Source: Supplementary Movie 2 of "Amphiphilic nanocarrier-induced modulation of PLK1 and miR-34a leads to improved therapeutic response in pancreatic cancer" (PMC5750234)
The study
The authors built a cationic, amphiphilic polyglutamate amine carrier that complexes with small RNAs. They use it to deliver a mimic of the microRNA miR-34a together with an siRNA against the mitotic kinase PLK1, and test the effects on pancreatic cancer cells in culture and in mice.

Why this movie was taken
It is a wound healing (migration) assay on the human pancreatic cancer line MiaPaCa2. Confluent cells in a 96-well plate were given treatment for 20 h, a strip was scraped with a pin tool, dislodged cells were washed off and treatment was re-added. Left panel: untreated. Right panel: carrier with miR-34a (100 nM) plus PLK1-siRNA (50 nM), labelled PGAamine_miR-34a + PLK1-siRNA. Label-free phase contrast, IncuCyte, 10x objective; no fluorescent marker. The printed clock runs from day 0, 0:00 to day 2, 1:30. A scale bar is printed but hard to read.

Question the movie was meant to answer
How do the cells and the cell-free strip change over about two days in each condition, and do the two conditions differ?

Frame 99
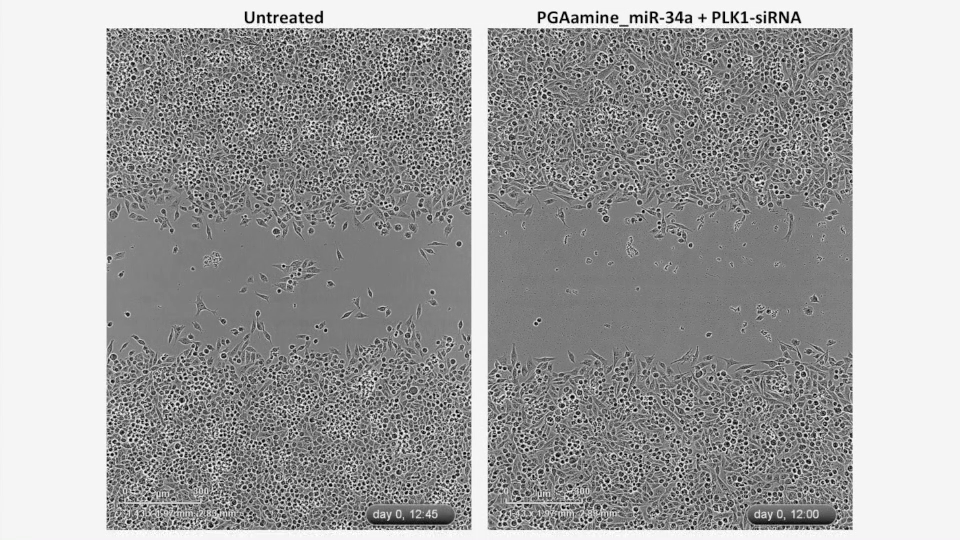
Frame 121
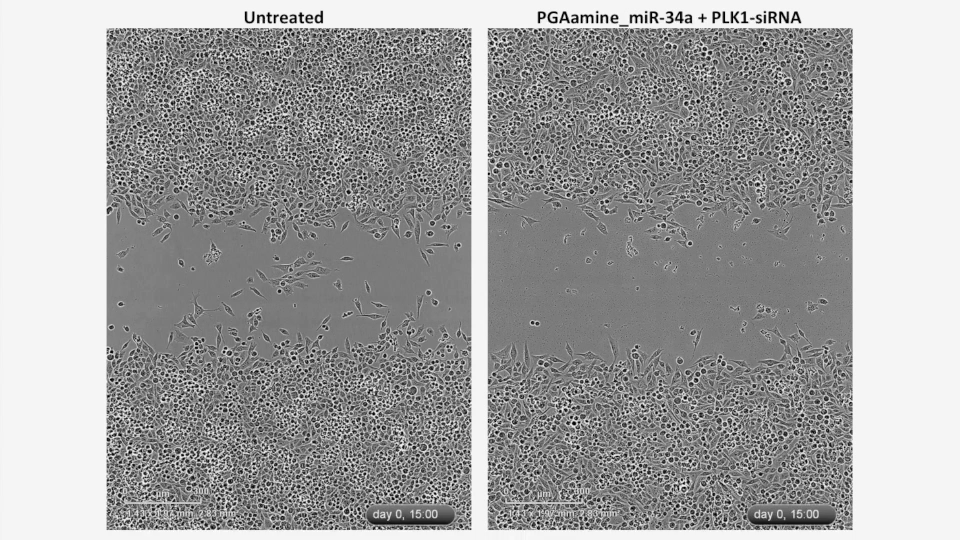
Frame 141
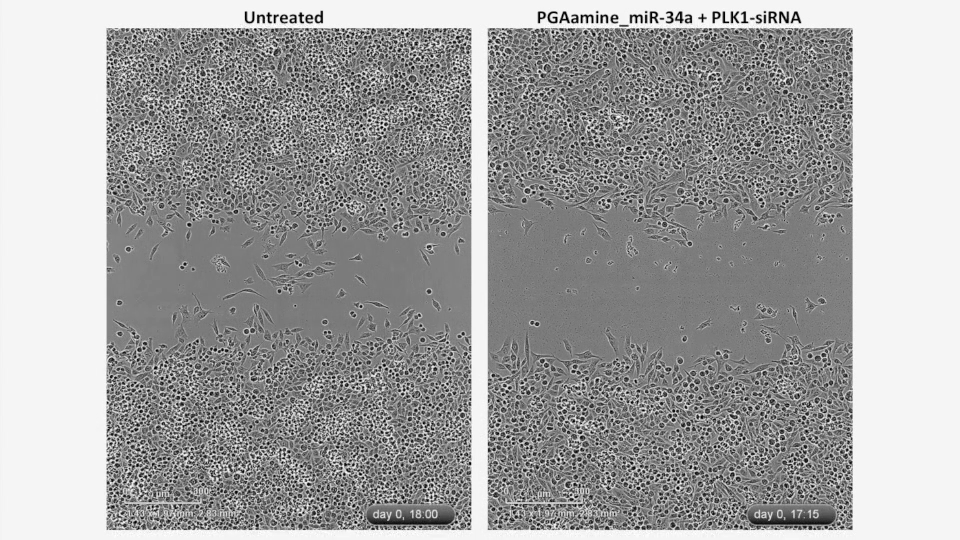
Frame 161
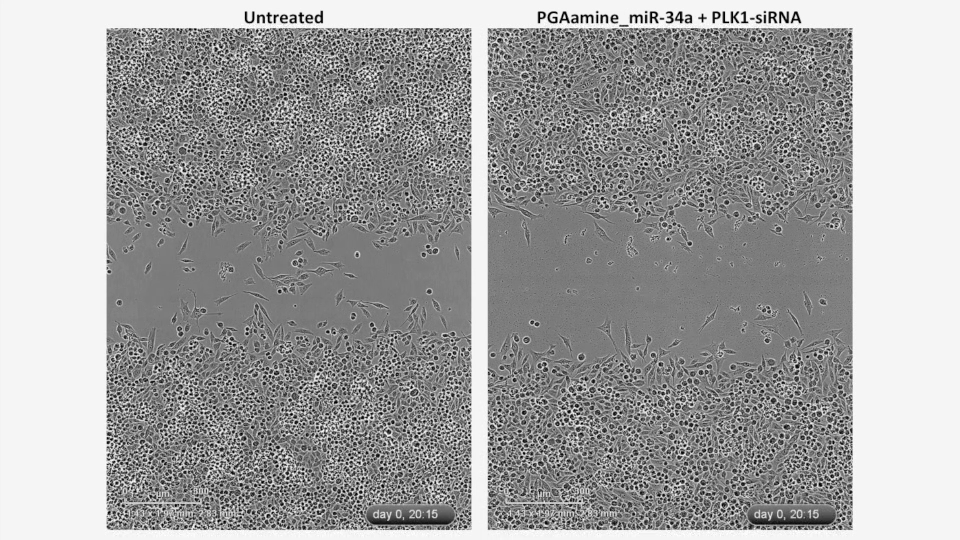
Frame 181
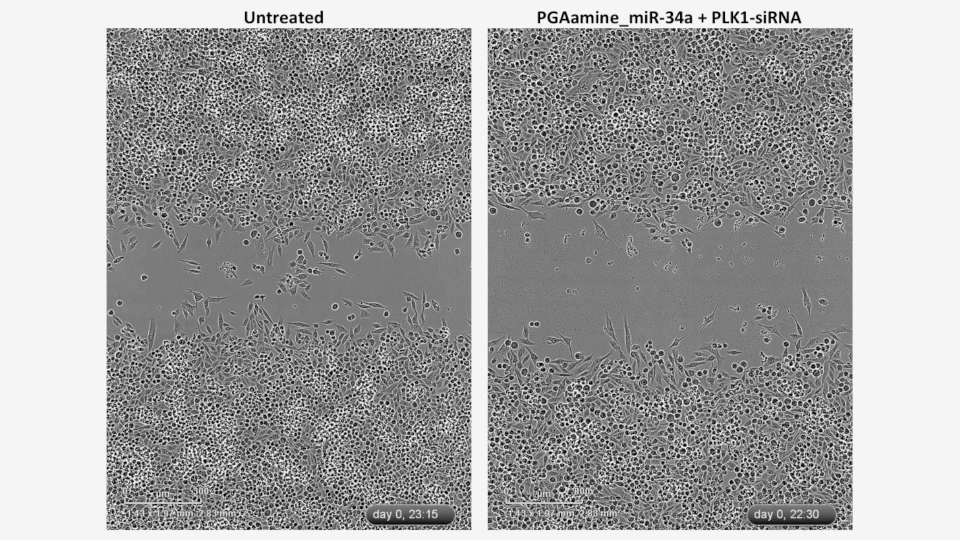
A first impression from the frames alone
An apparently dead cell cluster stays still for about 14 h, then shifts once living cells crawl onto or beside it. Seen: the granular cluster holds its place until about 14:15, when a spindle cell reaches and climbs onto it. By 20:15 it has moved by what I estimate as several tens of micrometres, while a small fixed speck below the island seems not to move. It then moves back and forth while spindle cells lie against or under it through day 1, 9:30, and is steadier after most of them leave. The notes called it inert and did not report this motion. Inference: migrating cancer cells grip and tow a dead aggregate, or partly engulf it. That would show traction large enough to move cargo, and an interaction between live and dying cells inside the wound. Passive loosening and medium flow are alternatives.

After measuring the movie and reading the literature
Crawling cancer cells drag one dead-looking clump
In one well, a granular, apparently dead clump of cells sat still for about 14 hours and then moved back and forth by up to about 0.1 mm after a crawling cancer cell climbed onto it, but two clumps touched by cells in the other well did not move, so contact alone is not enough.

In the untreated well a granular clump, about twenty pixels across and lacking the dark bodies of intact cells, lies in the scraped strip. The first reader said that it rests for about 14 h and then shifts when living cells climb on it. For this one clump, that is correct. Cause and mechanism are untested: there is no viability dye, engulfment reporter, inhibitor or replicate.

The printed bar gives about 3.9 um per pixel. The panel contains 47 distinct images, every 45 min and later every 2 h. A fixed speck below the island stays within about half a pixel for 33 h, so the field does not drift. Against this, the clump's centre scatters by 1.6 um between 1:30 and 13:30. At 14:15 the tip of a spindle cell coming from above touches it, and at 15:00 that cell lies over it. From then the clump turns, changes shape and travels: 60-73 um from rest at 20:15, 100-108 um at 24:45, back to 32-42 um at 29:30, out again to about 90 um at 35:30, and 53-65 um at the end. The ranges compare a hand-seeded centroid, which includes part of the contacting cell, with the granular part read by eye. A cell lies on or against it at the times inspected. The claim that it steadies late is only partly true.

Other objects limit the claim. Of four resting objects later touched by cells, two moved: this clump and a small round body in the same well, which at times had a visible gap to the nearest cell. Two did not, both in the treated well: an elongated clump with a spindle cell and a rounded cell against it, and a debris group reached late. A fifth, one of a treated pair, vanished and is unresolved. Two untouched treated objects stayed within a pixel. Contact is therefore not sufficient. Small loose bodies also changed place in the first hours with no cell on them, so passive drift exists.

The best reading is that crawling cells adhere to a loosely held dead-looking aggregate and drag or push it. Pulling cannot be told from pushing at this sampling, the force need not be large, and engulfment is not seen.

The source paper uses the movie only for closure and neither reports nor plots this. The nearest known result is that astrocytes in a scratch culture stick to corpses and drag them, and a neuron pulls one; zebrafish epithelium pushes apoptotic cells, and amoebae carry large cargo. What is left is a clear but single example in a carcinoma line.

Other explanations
(1) Passive loosening or medium flow, ~10%. For: a small dark body changed place near the cluster in the first 3 h with no cell visibly on it, and the second, small round body at ~24-25 h is separated by up to tens of um from the nearest visible cell. Against: the clump holds for 14 h in the same well, then moves both ways, starting at contact. 
(2) Stage drift, registration or compression artefact, <1%. Against: specks fixed to ~0.5 px. 
(3) A living cell already inside the clump revived, or the clump is partly alive and moves itself, ~10%. For: dark round bodies and spindles appear in it later (frames 157-205). Against: they appear only after the outside cell climbs on. 
(4) Apparent motion only, from a cell changing the outline, ~2%. Against: the granular part itself is at about (212,258) before contact and (229,277) at 24:45, about 25 px away. 
(5) Engulfment as the cause, ~3%. No vacuole or clear shrinkage is visible at 3.9 um/px, which is too coarse to exclude it.

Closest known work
PMC3312890 (opened, passages): the nearest. In a scratch-injured neural culture, time-lapse shows astrocyte processes sticking to dead cells and dragging them to the cell body, and a neuron adhering to a corpse and pulling it. Same: scratch wound, dead cells, living cells adhere and drag. Differs: astrocytes and neurons, free-floating corpses, ending in engulfment shown by electron microscopy. What is left as new: one example in a carcinoma line, with a multi-cell clump at rest on the plate moved back and forth and not cleared in 49 h. 
PMC13522565 (opened, passages): zebrafish surface epithelium pushes apoptotic targets with 'epithelial arms' and disperses them. Same: living cells move dead ones mechanically. Differs: embryo, intact epithelium. 
PMC6364505 (opened, passages): single Dictyostelium cells move objects up to five times their own size by unspecific adhesion. Same: crawling cells carry objects. Differs: amoebae, artificial cargo. 
PMC5712531 (abstract only): non-professional phagocytes engulf corpses, general background.

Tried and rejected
Automatic bright-texture segmentation followed the clump to about 25 h, but took in a contacting cell at 14:15 and from 25:30, and jumped to neighbouring cells from 33:30; replaced by a seeded mean-shift centroid. Template matching failed after contact because the clump deforms; on the contacted treated clump its peak stayed at 0-1 px but at low correlation (0.26-0.5), with one stray value of (4,7) px. For the treated pair the match broke up late, with stray shifts of about 10 px, and one of the two bodies disappeared; unresolved. An automated census of inert objects was too affected by 1-px panel jitter and by cells overrunning objects to give a rate. Ten literature searches found no carcinoma scratch-assay report, but they cover only titles and abstracts of open papers.

